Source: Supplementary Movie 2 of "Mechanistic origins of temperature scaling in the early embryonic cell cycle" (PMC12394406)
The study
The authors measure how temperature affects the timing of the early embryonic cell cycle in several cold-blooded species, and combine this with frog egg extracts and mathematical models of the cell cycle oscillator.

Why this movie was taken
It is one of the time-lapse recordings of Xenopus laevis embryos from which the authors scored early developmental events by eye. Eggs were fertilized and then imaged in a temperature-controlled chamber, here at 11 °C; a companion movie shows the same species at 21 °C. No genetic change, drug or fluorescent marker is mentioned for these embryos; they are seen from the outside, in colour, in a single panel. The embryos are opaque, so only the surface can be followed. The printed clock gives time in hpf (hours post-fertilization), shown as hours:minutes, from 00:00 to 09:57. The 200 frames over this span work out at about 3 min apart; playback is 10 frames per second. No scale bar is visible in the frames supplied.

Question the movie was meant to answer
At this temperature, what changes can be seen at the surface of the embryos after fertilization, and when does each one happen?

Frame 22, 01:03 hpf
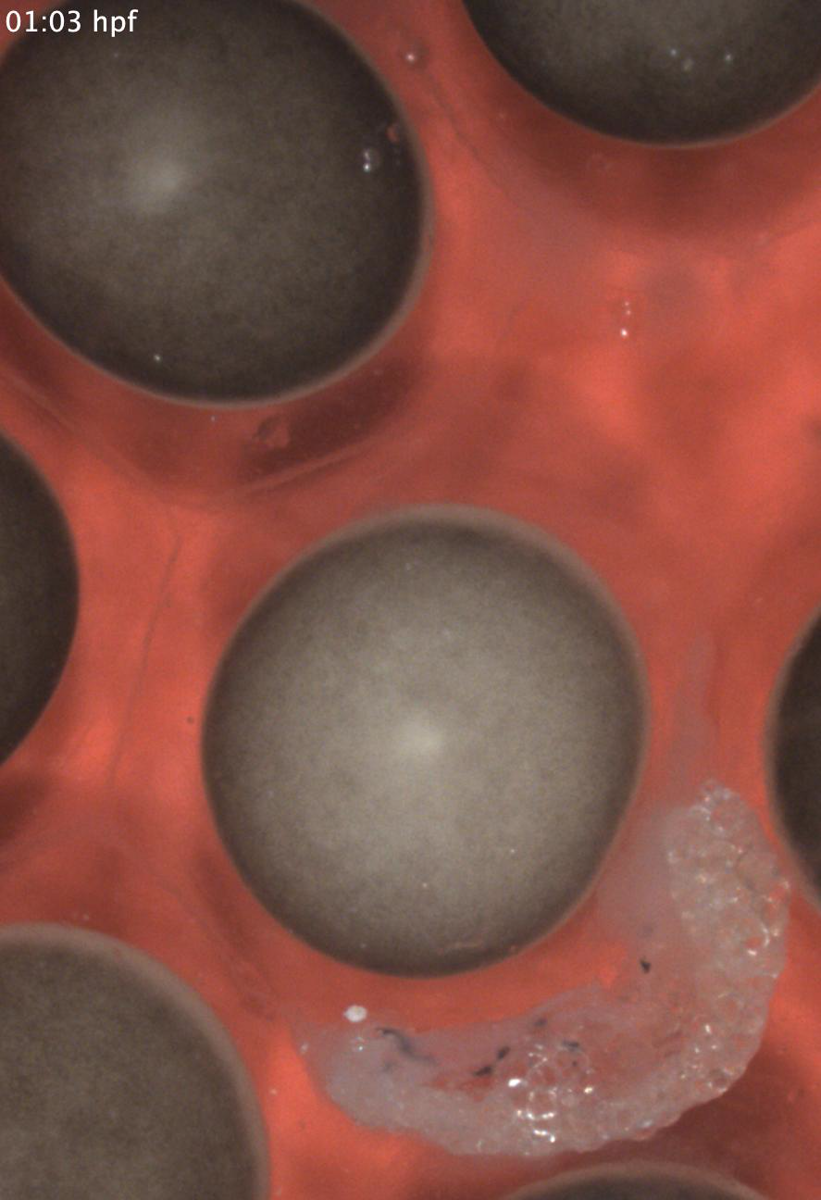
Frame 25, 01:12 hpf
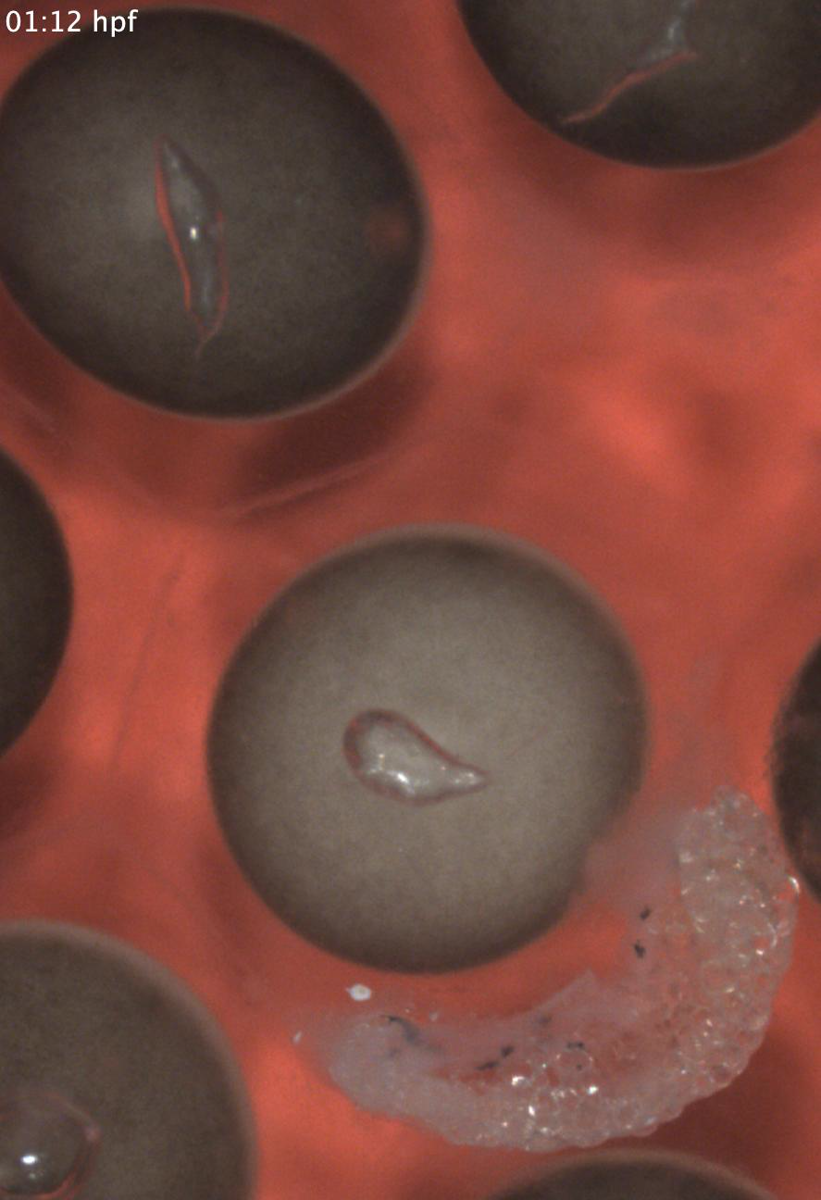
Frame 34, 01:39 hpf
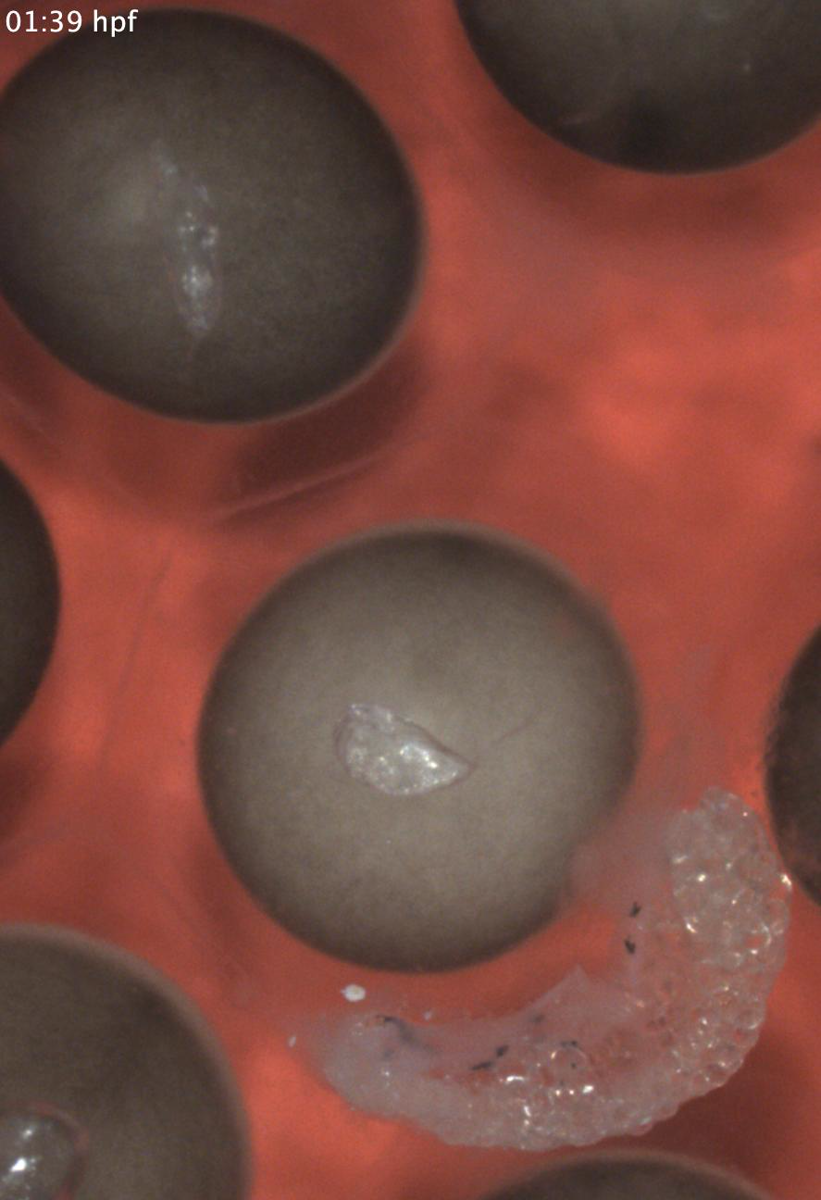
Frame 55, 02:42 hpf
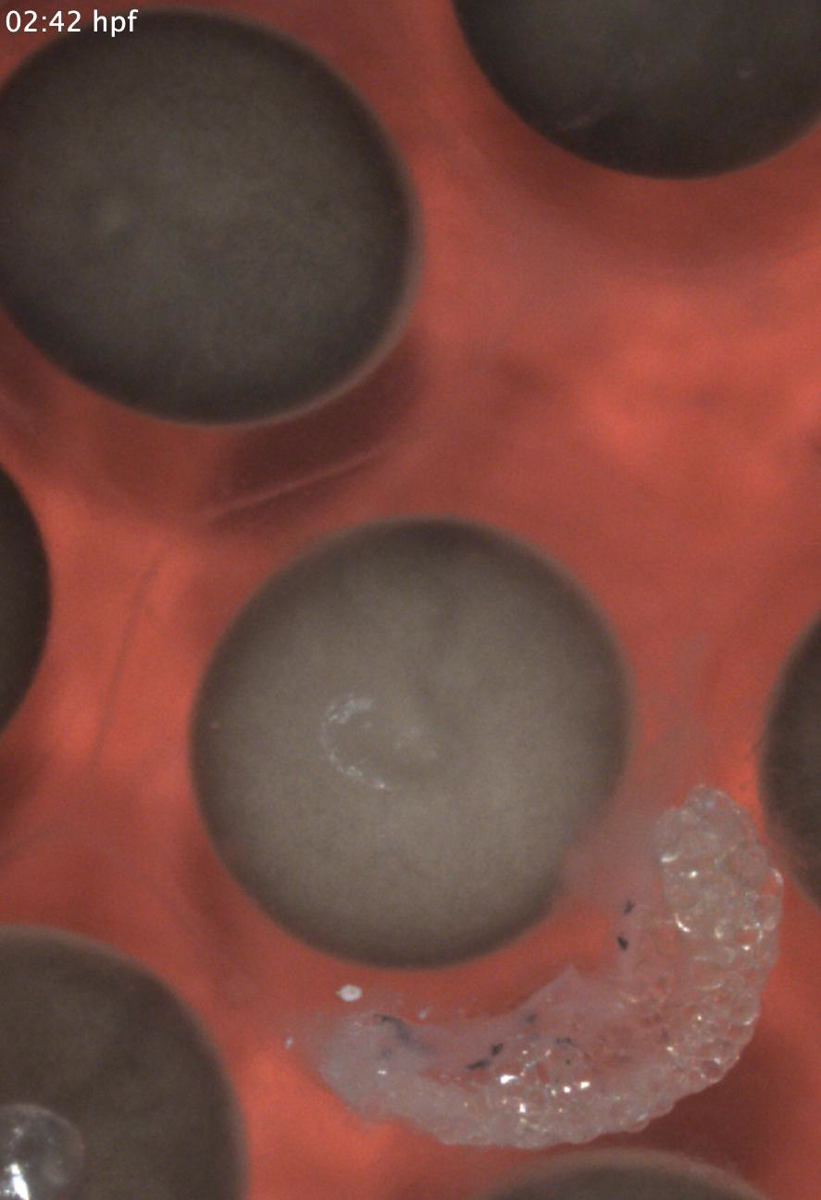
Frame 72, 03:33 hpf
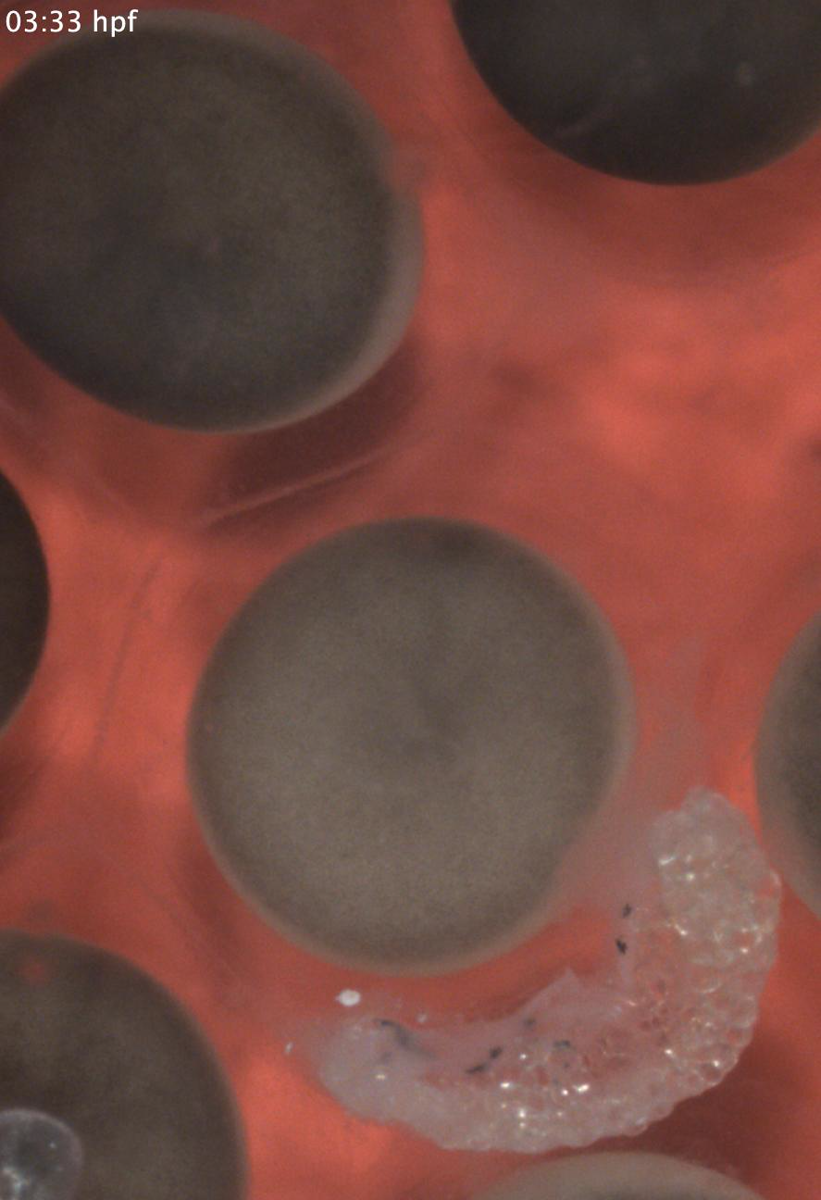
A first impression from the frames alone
Slow one-way surface drift during the quiet first cycle may be cortical rotation. After righting ends, the pale animal patch keeps moving away from the lower-right margin between 01:06 and 02:48. By my rough estimate from the close-ups it moves about 10° of arc, more than the small drift of the outline. Over the same period the pale vegetal rim becomes visible on the lower right, before the contraction wave starts. A whole-egg roll should stop once dense yolk is lowest, so continued motion away from upright is notable. In Xenopus the cortex normally turns about 30° relative to the yolk in the second half of the first cycle, exposing paler surface on the future dorsal side. This would be a slowed timing event not listed in the notes, and its temperature scaling is driven by microtubules and motors rather than by Cdk1 alone. The drift seems to begin early in the cycle, so a residual roll remains possible.

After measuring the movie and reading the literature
Frog egg surface creeps before first contraction wave
In a cold frog egg the dark cap slowly tilts sideways by a few degrees during the first cell cycle; the early part looks like settling around a chamber disturbance, and the cause of a later speed-up, seen in 3 of 4 tracked eggs, was not tested.

The question is whether slow surface motion in a cold Xenopus egg, between righting and the first contraction wave, is cortical rotation, the microtubule-driven turn of the cortex over the yolk that sets the dorsal side. The decisive tests, separate cortex and yolk marks or microtubule loss, cannot be made on these movies, and the weaker test available, direction against the first furrow, did not support it.

The motion is real. Fitted rotation of the pigment texture shows the upper-left cap moving left, and known injected rotations are recovered. The total over frames 25-56 is 5.5-10 degrees depending on frame spacing, of which about 2.5 is the outline moving. The first reader's 10 degrees is the upper end.

It is not steady. Speed falls from about 7 degrees per hour to about 3.4, near the method's error, and returns to about 7 at frames 60-64.

The early phase lies around a disturbance at 01:09-01:12, when the scene jumps, dims and gains reflections. Three of four eggs then creep in similar image directions, and three of four decay together; the fourth, barely in view, is erratic. Cortical rotation is oriented separately in each egg by sperm entry (established knowledge), so shared direction favours settling and residual roll. The upper-left egg was already moving that way beforehand.

Later, three of four eggs speed up at about 0.6-0.8 of the time to first cleavage. That suits cortical rotation, which ends when the contraction wave marks mitosis. But one egg lies close to its furrow axis, one fairly close, and one about 80 degrees away. A field jump at 59->60, unreliable fits at 43-56 and loss of rigid motion by frame 64 leave early contraction or an optical shift possible. The pale rim rises across the jump and stays high only during the wave.

In the 21 °C movie, six of six eggs slow after righting, from 20-59 to 5-16 degrees per hour at frames 66-78; none approaches a 30-degree turn. Against a flat negative, two of six (E3, E5) move faster at frames 80-92, at 27 and 32 degrees per hour within 20 degrees of their furrows, possibly during the contraction wave; E3 was aligned from righting onwards. Fits there are broad-peaked and not outline-corrected, so this comparison is weak. It shows no dependable cortical-rotation signal from the animal pole.

The passages searched and Fig. 1 do not report the drift. Observation partly confirmed; cause untested; early part probably settling.

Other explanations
Residual whole-egg roll (with settling, 65% for the early part; about 10% late): UL keeps its righting axis; all 6 Movie 1 eggs are slower at frames 66-78 (5-16 deg/h) than at 20-26 (20-59 deg/h). Against: in Movie 1, E5 rises to 41 and E6 to 36 deg/h at 28-40 before slowing, and BL in Movie 2 changes direction by about 70 deg.
Early off-centre contraction before the wave: about 35% late. UL left/right halves moved alike at frame 62 (-0.30, -0.28 deg/frame) but not at 64 (-0.56, -0.13); the wave then drives 14 deg/h at 69-72 with partial reversal at 75-78. Split-cap fits are noisy.
Optical shift from a changing fluid film, video compression, or the 59->60 bump: about 25% late. Against: lag-6 fits at 60 and 63 match summed lag-1 fits.
Outline drift alone: substantial at 25-40. Late, the UL right edge is still, but the centre top edge moves up 2 px over 60-64, about a third of that egg's cap motion; BL and TR outlines were not measured.
Pure tracking noise: rejected where lags 1, 3 and 6 agree (25-34, 60-65); not rejected at 37-56.

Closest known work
Nearest: PMC4227238 (opened by passages), a review: cortical rotation moves the Xenopus cortex over cytoplasm by microtubules, is governed by Cdk1/MPF, and stops at mitosis I entry with a visible surface contraction wave. Same: surface motion before the wave. Differs: not about 11 °C or animal-cap tracking. It argues against the first reader's contrast of this timing with Cdk1.
PMC9515810 (opened by passages): vegetal microtubule alignment and reduced cortical rotation in wnt11b mutants; vegetal and genetic.
PMC8377445 (opened by passages): frog temperature scaling, embryos chosen at first cleavage, so this phase is not covered.
Left as new: only unproven speeds at 11 °C. Searches of PMC titles and abstracts returned no temperature series for cortical rotation; classic papers outside that index were not checked.

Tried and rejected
Small-window tracking: too little range and texture after frame 40. Lag-12 fits: too weak. Circle outlines for UL: unreliable; local edges used. Split-cap fits: noisy after frame 45. Pale-rim ratio: noisy, confounded by the jump. Movie 1 furrow offsets: frames 48-54 are 71, 61, 3, 88, 30, 55 deg; 66-78 are 62, 85, 15, 43, 58, 64; 80-92 are 57, 89, 13, 66, 18, 43. Movie 1 limits: correlation peaks are broad (score 1-3), no injection test was run there, outlines were not corrected, and jumps at 57 and 63 interrupt the series. TR furrow was not measured. Furrow angles were read by eye.

